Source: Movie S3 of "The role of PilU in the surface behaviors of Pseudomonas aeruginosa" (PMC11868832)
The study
The authors compare wild type with mutants lacking PilU or PilT, two related proteins linked to pilus retraction, using pilus labelling and single-cell tracking, and ask how each affects behaviour on surfaces.

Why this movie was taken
It is an example of surface behaviour for one strain, most likely ∆pilT carrying a plasmid for an arabinose-induced, labellable pilin (PilA S99C); S1 is the wild-type and S2 the ∆pilU counterpart. Live bacteria are in a flow cell on glass at 30 °C, in FAB medium with glutamate and arabinose. Single grey bright-field panel; no fluorescent marker, and pili are not labelled in this view. Stated frame interval 30 s, 440 frames, so about 220 min; no printed clock. Scale bar 5 µm.

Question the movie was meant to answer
How do individual cells of this strain behave on the surface over time, and does their position or orientation change?

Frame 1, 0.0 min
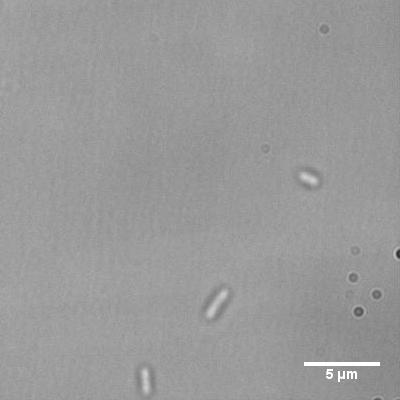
Three *Pseudomonas aeruginosa* rods sit far apart on the glass, at a stage of surface life when each acts alone. Such a cell has two motors: a single polar flagellum for swimming, and type IV pili, thin PilA filaments usually extended from the poles. PilB drives pilus assembly; in wild type, PilT, with PilU assisting, powers disassembly, so an attached pilus shortens and drags the cell along (twitching). If this is the ∆pilT strain, as is likely but not certain, cells should still make pili but retract them poorly, so pili would serve more as tethers than as winches. The movie asks whether such cells still travel, pivot, tilt or let go, with division adding new cells over the hours.

At this moment all three appear to lie at or close to the surface. The central cell, about 2.4 µm long and evenly outlined from pole to pole, is probably lying flat. The cell nearest the cluster of small round specks is only about 1.5 µm long and blurrier, so it may be newly divided or partly tilted off the glass. None shows a clear division constriction. One frame cannot reveal movement or firmness of attachment, and the pili are unlabelled, so their activity must be inferred from how the bodies move.

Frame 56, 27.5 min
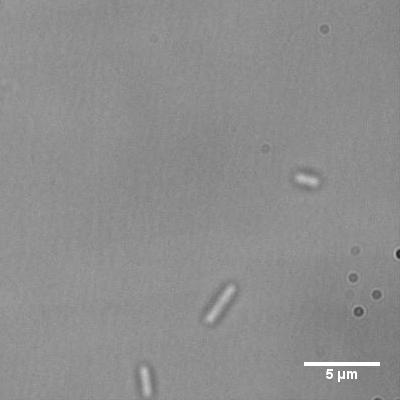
All three cells are growing but essentially staying put, so over this half hour growth outweighs travel. The central rod lengthens gradually from about 2.4 to 2.9 µm, roughly a fifth, while its midpoint shifts only about 0.2 µm. In rods like this, MreB-guided synthesis inserts new wall along the cell's sides, pushing the poles apart, so outward movement of a pole here need not mean twitching. No constriction is visible yet.

The shortest cell also lengthens slightly and pivots, not gradually but in one burst: it turns about 13° between 18 and 20 min, then eases back a few degrees and holds. The specks on the glass stay fixed, so the turn is real. The lowest rod turns a few degrees. A burst followed by a stable new angle suggests that one adhesion point gave way or formed while others held; flow, flagellar activity or a pilus tug could have supplied the push, and growth alone would be too slow. The frames cannot separate these. Little travel suits weak pilus retraction in ∆pilT, but three nearly stationary cells do not establish the genotype.

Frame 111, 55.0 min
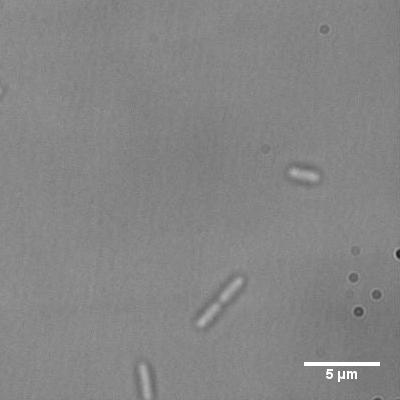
The central cell has moved into division, remaining on its patch of glass throughout. It lengthens from about 2.9 to 4.3 µm, faster than in the previous half hour, with its two poles moving apart about a midpoint that hardly shifts. That is growth, not twitching. A faint midcell notch appears at about 41–46 min and by 55 min is a deep constriction between two nearly equal halves. In *P. aeruginosa*, an FtsZ ring organises such midcell septum synthesis, building the two new poles. Bright-field cannot show whether the cytoplasms are already sealed apart, and the halves remain in line, so separation is not complete.

The shortest cell grows from about 1.6 to 2.1 µm while its midpoint shifts about 0.4 µm, mostly after 41 min. One-sided anchoring during growth accounts for part of this, but the sideways component needs a small slide or pivot, perhaps from flow or pilus tension. The lowest rod also lengthens, with little turning. Poor retraction remains plausible, not proven.

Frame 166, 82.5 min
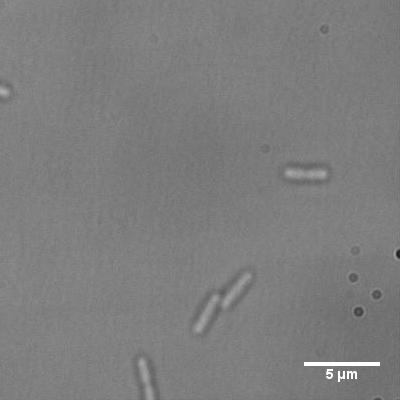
The central cell completes its division and becomes two daughters that stay beside each other. They remain nearly in line to 64 min, bend slightly at their junction by 69 min, then break alignment by 73.5 min, when their new poles sit side by side. Separation probably required enzymes that cut the shared septal wall. Each daughter grows from about 2.1 to 2.8 µm. Their outer, old poles move apart until about 69 min, then hardly shift while the inner poles slide past one another. This fits growth compressing a pair adhered near its old poles until the weakened junction gives way; pilus tension could contribute, but neither daughter crawls off.

The once-shortest cell now reaches about 2.9 µm, with a faint midcell notch suggesting early division. It turns about 10° while its midpoint moves only 0.1–0.2 µm, so it pivots without travelling. The lowest rod's visible pole advances about 0.4 µm, consistent with growth, and it too is notched near midcell by 82.5 min. Another cell's pole edges into view, but growth and sliding cannot be distinguished there. Growth still dominates movement, compatible with weak retraction.

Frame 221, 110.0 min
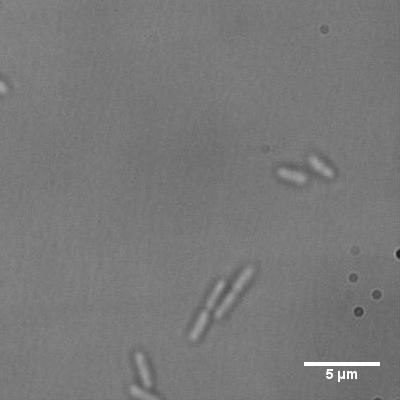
Division now drives the large movements, and freed cells begin to swing about one pole. The once-shortest cell constricts deeply and its halves buckle at their junction through 105.5 min; one frame later, at 106 min, one daughter has snapped about 27° to the opposite side. It turns about 50° in all by 108.5 min, its new pole moving roughly 1.2 µm while its old pole shifts only about 0.3 µm, as if hinged there. Growth against anchored old poles explains the buckling, and its release probably starts the snap.

Its sister then swings nearly 40° out and back within two frames, 108 to 109 min, about its own old pole and without touching a neighbour. Release of strain cannot reverse itself like that; flow, flagellar activity, thermal jostling or residual pilus tension acting on a polar tether could.

The lowest rod's daughters break alignment between 91.5 and 93.5 min, then stay close. Both central daughters elongate along each other to about 4 µm. One is notched by 101 min, the other by about 110 min. This second round, about an hour after the mother's, shows robust growth. No cell crawls away, still compatible with weak retraction.

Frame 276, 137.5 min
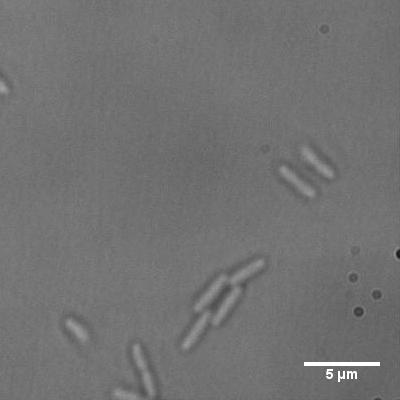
The central lineage finishes its second round of division, so one founder has become four cells still packed together. One pair breaks alignment by about 119–124 min, its new poles sliding past each other. The other pair begins to bend at its junction at about 118–121 min, and its outer daughter turns roughly 20° by 133 min. All four reach about 2.6–2.9 µm, and the group's ends move outward only 0.6–0.8 µm, which growth and mutual pushing can explain.

The two separated sisters each grow from about 1.9 to 2.6–2.7 µm. Each keeps its outer, old, pole nearly fixed and extends from the other. One keeps wagging about that pole, jumping by about 15° between neighbouring half-minute frames until 113.5 min, then settling roughly parallel to its sister with an occasional further excursion. A hinge-like polar anchor with flow, flagellar, thermal or pilus forces is plausible. The lower rod reaches about 3.5 µm and is notched midcell by 137.5 min.

A separate rod, a little under 2 µm long, appears between two frames at 134–134.5 min and stays put, probably a swimmer landing. Swimming arrival needs the flagellum, not pilus retraction, so it does not argue against ∆pilT.

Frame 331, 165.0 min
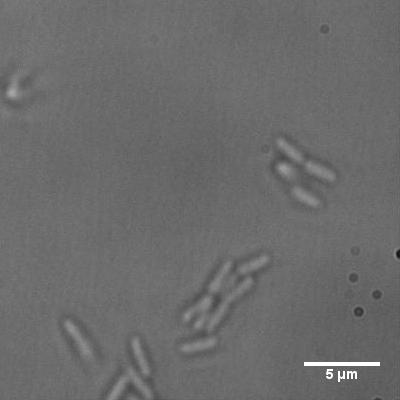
Another round of division crowds the surface, and some cells now flip between lying and tilting within a minute or so, so orientation changes more than location. The two separated sisters constrict by about 151 min and yield four cells of roughly 2 µm. One newborn turns by 158 min, stands up as a bright, compact body at 162.5 min, lies flat by 163.5 min, and is lifted again at 165 min. Another swings about 40° by 161.5 min and is back by 165 min, with its outer pole held. The cell at the far edge becomes compact from about 146 min, suggesting a steeply tilted, pole-held rod.

In the central group the founder's great-granddaughters appear, some faint and probably tilted or partly overlapped. One outer daughter swings about 40° between 162.5 and 163.5 min, keeping its old pole in place, again like a hinge. Divisional release could start such a swing, but the reversals need a fluctuating force: flow, flagellar activity, thermal jostling or residual pilus tension.

The newcomer has stayed, lengthening from 1.9 to about 3.1 µm from one fixed pole; growth and lying down probably both contribute. No cell clearly twitches away: polar tethering fits ∆pilT but does not prove it.

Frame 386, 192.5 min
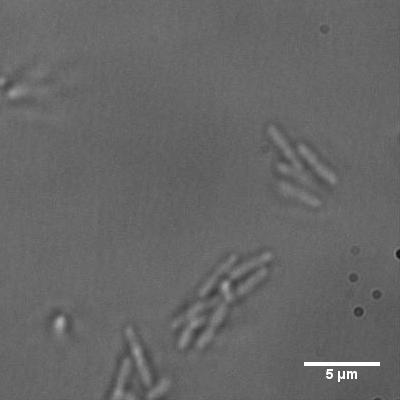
Cells keep growing while swinging and tilting about one held pole, often several times over. The outer daughter in the central group undoes its 40° swing in a single step, between 168.5 and 169 min, around the same old pole. The lowest sister in the separated group swings to and fro repeatedly from 166 to 173 min, with one pole hardly moving. The lifted newborn alternates between standing and lying over the first few minutes before staying down. Fluctuating flow, flagellar activity, thermal jostling or residual pilus tension acting on polar tethers fits these reversals.

The newcomer, about 3.3 µm long, stands on its held pole for one frame at 172 min and lies down again by the next. Its far half then fades, and at 179.5 min, within 30 s, only about 1.5 µm remains, at the same site and angle, with no detached piece in view. It most likely divided and lost the far daughter to the flow, although tilting alone is not excluded. The remaining cell rises and looks compact and bright at 192.5 min.

The separated sisters lengthen from roughly 2 to 3 µm or slightly more, and a bright, probably tilted cell appears within the crowded central group. No clear crawling is visible: tethering still fits, without proving, ∆pilT.

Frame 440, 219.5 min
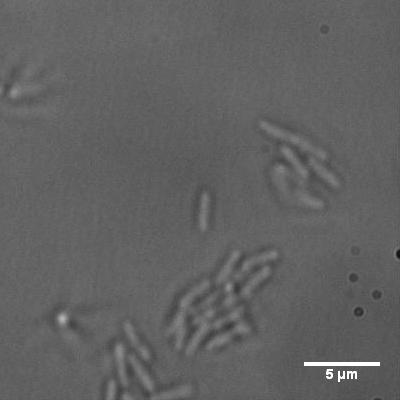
Another wave of division crowds all three groups, and daughters stay packed where they are born. The central group becomes about 1.5 µm wider with no gain in length, as rods grow, divide and slip alongside one another. A faint patch hangs at its edge from about 208 min and becomes a flat rod there by 213.5–215 min, so a tilted, held member lying down is more likely than a fresh landing. In the separated group, two flat rods divide by 206 min. One daughter then swings into line with a neighbour, so the apparent 4.8 µm rod is probably two cells end to end. Beside them, one body dims and blurs from about 196 min, probably lifting off the glass, lies flat briefly at about 213.5 min, then blurs again. The compact cell at the newcomer's site still looks upright.

A further rod, about 2.6 µm, lies on bare glass by 218.5 min. A blurred body comes into view there at 215 min, contracts to a compact blur near one end of the rod's final site at 216–217 min, and lengthens again before lying down. It is probably one cell landing, pivoting on a pole and then settling.

Across the movie, orientation changes repeatedly, but no cell visibly crawls away. Growth, division and polar pivoting dominate, fitting weak retraction in ∆pilT without establishing genotype.

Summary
The *P. aeruginosa* rods turn three widely spaced founders (0 min) into three microcolonies (219.5 min), mainly by growing and dividing in place, with at least one arrival from outside (134.5 min). In the central lineage, constrictions appear at about 41–46 and 101–110 min, great-granddaughters by about 165 min and another wave near 206–219 min, so each generation takes roughly 50–60 min. Growth drives the poles apart while old poles tend to hold their sites. Sisters buckle at the weakened junction (69–73.5 min) and slip side by side, packing the central group into a raft. From 106 min freed cells swing about one pole, and from 108–109 min some swings reverse within a minute. Cells also tilt reversibly: a newborn stands and lies down between 162.5 and 163.5 min. The newcomer probably divides and loses its far daughter at 179.5 min, leaving an upright-looking cell. A lone rod settles by 218.5 min. If this is ∆pilT, unretracted pili probably help tether poles, though other adhesins could too.

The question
The movie answers the behavioural part clearly for these few cells: orientation changes repeatedly, often within 30 s, while position changes little. The two central, well-isolated founders move their midpoints only tenths of a micrometre before division (0–55 min), and later displacement follows growth, pushing or pivoting. Over the first 110 min the typical midpoint step is about 0.02 µm per 30 s and about 1% or fewer exceed 0.3 µm. In a second bright-field movie from the same study, its strain unlabelled, 13–22% of steps exceed 0.3 µm and cells scatter across the field, so these conditions do allow surface travel. Late crowding makes identities uncertain. The link to genotype is answered only partly: staying put fits weak retraction, but pili are unseen and neither strain is confirmed. Lack of travel does not single out ∆pilT, since *pilU* mutants studied elsewhere also fail to twitch (PMC12607626).

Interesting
1. Cells swing reversibly about one, often old, pole (108–173 min). The old pole may keep an adhesive that the new pole has yet to acquire. Pivoting is well supported; the cause is not. Track pole age at high frame rate, stop flow, and compare strains lacking the flagellum, pili or the Psl polysaccharide.

2. The newcomer, about 3.3 µm long, stands on one pole for a single frame at 172 min, then halves to about 1.5 µm between 179 and 179.5 min without its held pole moving. It may have shed a daughter into the flow, leaving the attached one upright from about 181.5 min. Confidence is moderate, since no detached cell is seen and tilt alone could shorten the image. Take membrane-dye z-stacks and follow each division.

3. Central sisters pack into a nearly parallel raft, whereas the other founder's sisters separate at 106–108.5 min and remain looser at 219.5 min. Early differences in adhesion or separation may shape a microcolony. With one colony of each kind, this is only a hint. Measure sister spacing and alignment across many founders, with and without matrix polysaccharides.

